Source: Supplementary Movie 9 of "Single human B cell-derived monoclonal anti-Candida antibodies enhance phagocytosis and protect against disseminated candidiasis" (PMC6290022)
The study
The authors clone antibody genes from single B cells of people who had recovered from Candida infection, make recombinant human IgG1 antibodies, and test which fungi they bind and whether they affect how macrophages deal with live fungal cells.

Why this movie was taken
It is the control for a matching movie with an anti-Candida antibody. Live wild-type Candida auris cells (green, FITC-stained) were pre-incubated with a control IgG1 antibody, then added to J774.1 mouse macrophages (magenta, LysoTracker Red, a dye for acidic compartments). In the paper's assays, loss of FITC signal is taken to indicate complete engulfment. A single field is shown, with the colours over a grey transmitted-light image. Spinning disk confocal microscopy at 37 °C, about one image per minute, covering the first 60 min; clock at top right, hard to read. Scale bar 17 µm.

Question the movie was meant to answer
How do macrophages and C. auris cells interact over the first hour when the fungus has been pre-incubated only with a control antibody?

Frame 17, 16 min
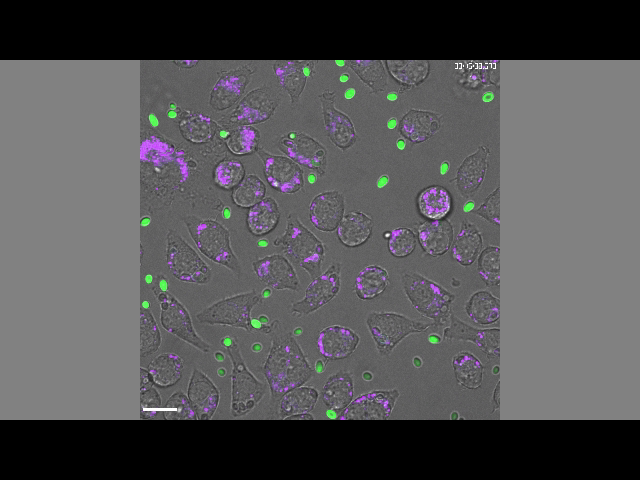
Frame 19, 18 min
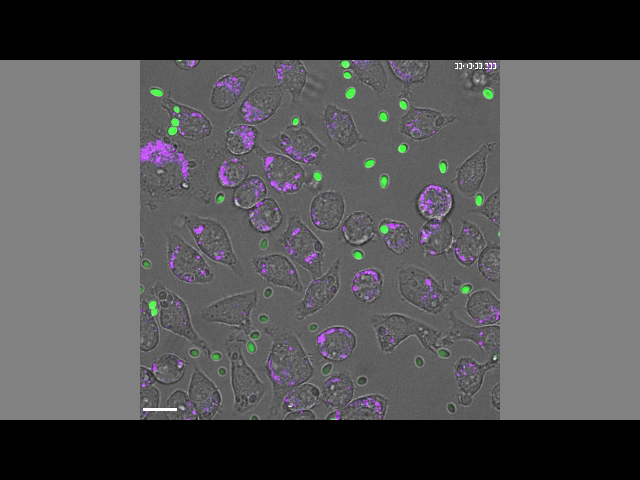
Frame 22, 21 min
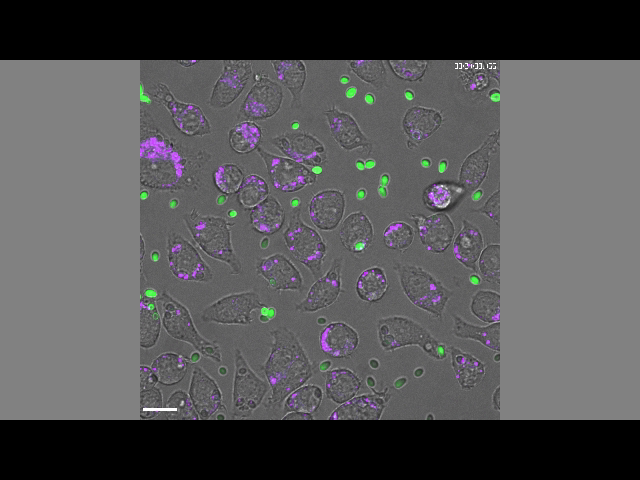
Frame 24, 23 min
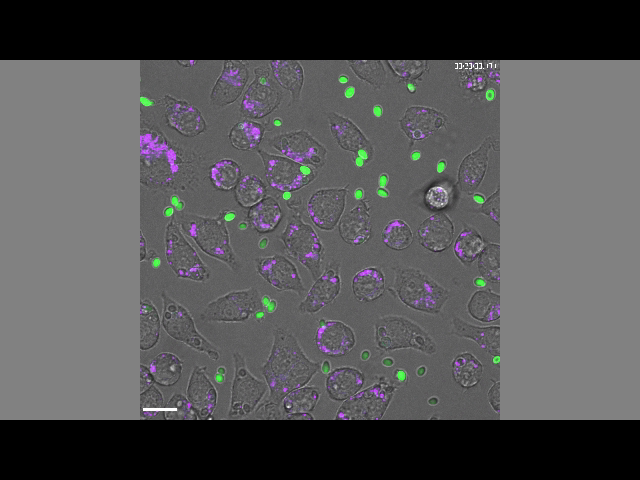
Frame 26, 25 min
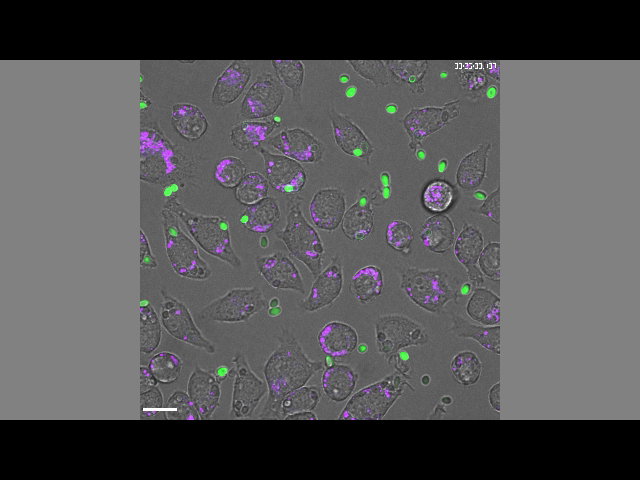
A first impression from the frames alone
Engulfed yeast that had lost FITC appear to regain a faint FITC ring late in the hour. Seen: several yeast lie inside macrophages as dark, almost FITC-free outlines for many minutes, roughly 16-33 min in the central-left cell and 28-33 min in the upper cell. From about 41-46 min the same sites show a distinct faint FITC ring, which in the upper cell is still clear at 60 min. The notes treat FITC loss as one-way. Established: FITC fluorescence falls reversibly with acid pH, and some Candida species limit or reverse phagosome acidification. Inference: some phagosomes may partly neutralise 20-30 min after sealing, through leak, reduced proton pumping or fungal metabolism. The main alternative is a slow focus change that brings the wall into the plane. A new yeast arriving at the same site is also possible.

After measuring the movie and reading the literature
Faint yeast rings reappear as imaging plane shifts
A few swallowed yeast whose green dye had faded show a faint green ring again after about 38-42 min, but the transmitted image changes over the same minutes and uneaten yeast dim and brighten too, so a focus effect is more likely than the acid compartment turning neutral, though the deciding test cannot be run on this single-plane movie.

The test that would settle this, a z-stack or a second pH-insensitive dye, does not exist for this movie, so the cause stays inferred.

FITC dims in acid (established), so a swallowed yeast loses its green as its compartment acidifies. The first reader saw some dimmed yeast regain a faint ring and suggested partial neutralisation.

The late rings are real pixels but not a uniform behaviour. Of four tracked yeast, two go from dark to ringed (15 of 16 late frames each, against 1 of 13 and 0 of 13 earlier), one was already ringed, and one never lights. The clearest, in the central-left macrophage, was taken in at 13-15 min, read zero for most of 16-40 and then carried a ring at about 5% of its saturated starting signal. The upper cell flickers and holds two yeast that may trade places. The lower-right ring was already present at 3-11 min, nearly vanished at 12-15 and returned later.

Uneaten yeast suggest why. Between frames 14 and 38, 202 of 610 detections of filled yeast were dim, often dark-centred, against 30 of 352 before and 30 of 152 at 39-50. Two free yeast brightened about 2.5-fold and 5-fold over 36-45 min, with no phagosome involved. A transmitted bright-halo index, measured away from yeast, rose over 17-37 and fell at 39-40 as rings appeared. A shifting imaging plane over residual FITC explains this most simply.

Several measurements do not help that reading. None of four series follows the index once slow time trends are removed. The central-left yeast's centre darkened rather than lightened. Shared flicker is not significant. Free yeast become dim again at 51-60 while rings persist. In the central-left yeast, LysoTracker left as FITC rose, and this is not a colour-overlay effect (rho -0.74 in magenta-free pixels). However, the relation is absent within the late period, and in two early frames with little LysoTracker FITC was still zero. That single yeast is the only support for neutralisation.

The comparable C. auris movie gave no clear repeat. The paper uses FITC loss as its engulfment marker; Figs 8 and 9 stop at ingestion or 30 min, and the passages read never discuss return. Acidify-then-neutralise is published for Cryptococcus, and neutralisation for C. albicans. The lesson I draw is narrow: in this movie, weak single-plane FITC cannot report phagosome pH.

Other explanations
Partial neutralisation in at least one yeast: about 17%. For (1 of 4 tracked): in the central-left yeast LysoTracker overlaps most frames at 16-40 and is near zero from 45; FITC against LysoTracker rho -0.75. Magenta overlay is not the cause: it stays -0.74 using magenta-free pixels. Against: within 42-57 the relation vanishes (rho -0.17, p=0.53); in 2 frames with little LysoTracker before the rise (20, 30) FITC is still 0; the lower-right ring still looks cyan-lilac, LysoTracker co-located, at 38-49; both changes coincide with the optical shift.
New or exchanged yeast: about 15%, mainly the upper cell (two yeast trading places) and the cell right of the rounded one. Against for central-left: no bright arrival seen.
Display, gain or compression near the display floor: about 8%. A static free yeast holds 11,300-12,600 for 40 frames, but it is near saturation and so a weak gain control.

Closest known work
Nearest opened: PMC9538179, live pHrodo imaging; acidify-then-neutralise in 7 C. neoformans events (16.7%) and 1 of 60 S. cerevisiae events. Same event class as proposed; different fungus and a real pH dye. If true, only the C. auris case would be new.
PMC3953444 (opened): FITC C. albicans with LysoTracker-loaded RAW264.7; live cells neutralise the phagosome. Same dyes; different species, fixed cells.
PMC6134096 (opened): ratiometric FITC; alkalinisation follows hyphal growth and yeast-locked C. albicans stays acidic for 4 h. Argues against reversal in a non-filamenting yeast, but C. auris was not tested.
PMC4006850 (abstract only; keyword read gave no match): C. glabrata in non-acidified phagosomes.
PMC9302974 (abstract only): variable C. neoformans phagolysosome acidification.
No C. auris phagosome-pH paper surfaced in checks.

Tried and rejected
Overlay bias as the reason for the FITC-LysoTracker anticorrelation: rejected, it persists in magenta-free pixels. Core brightness as a focus readout: works for 1 of 2 dark-to-ring yeast (rho 0.62 against -0.17). Common flicker and time-detrended link to the halo index: not significant. Sharpness index: contaminated by yeast number. LysoTracker area as a field-wide focus control: 4,961, 4,054, 3,641, 3,952, 3,531 by epoch, only a weak rebound. Movie 8 ring scan: mostly free yeast or new arrivals.

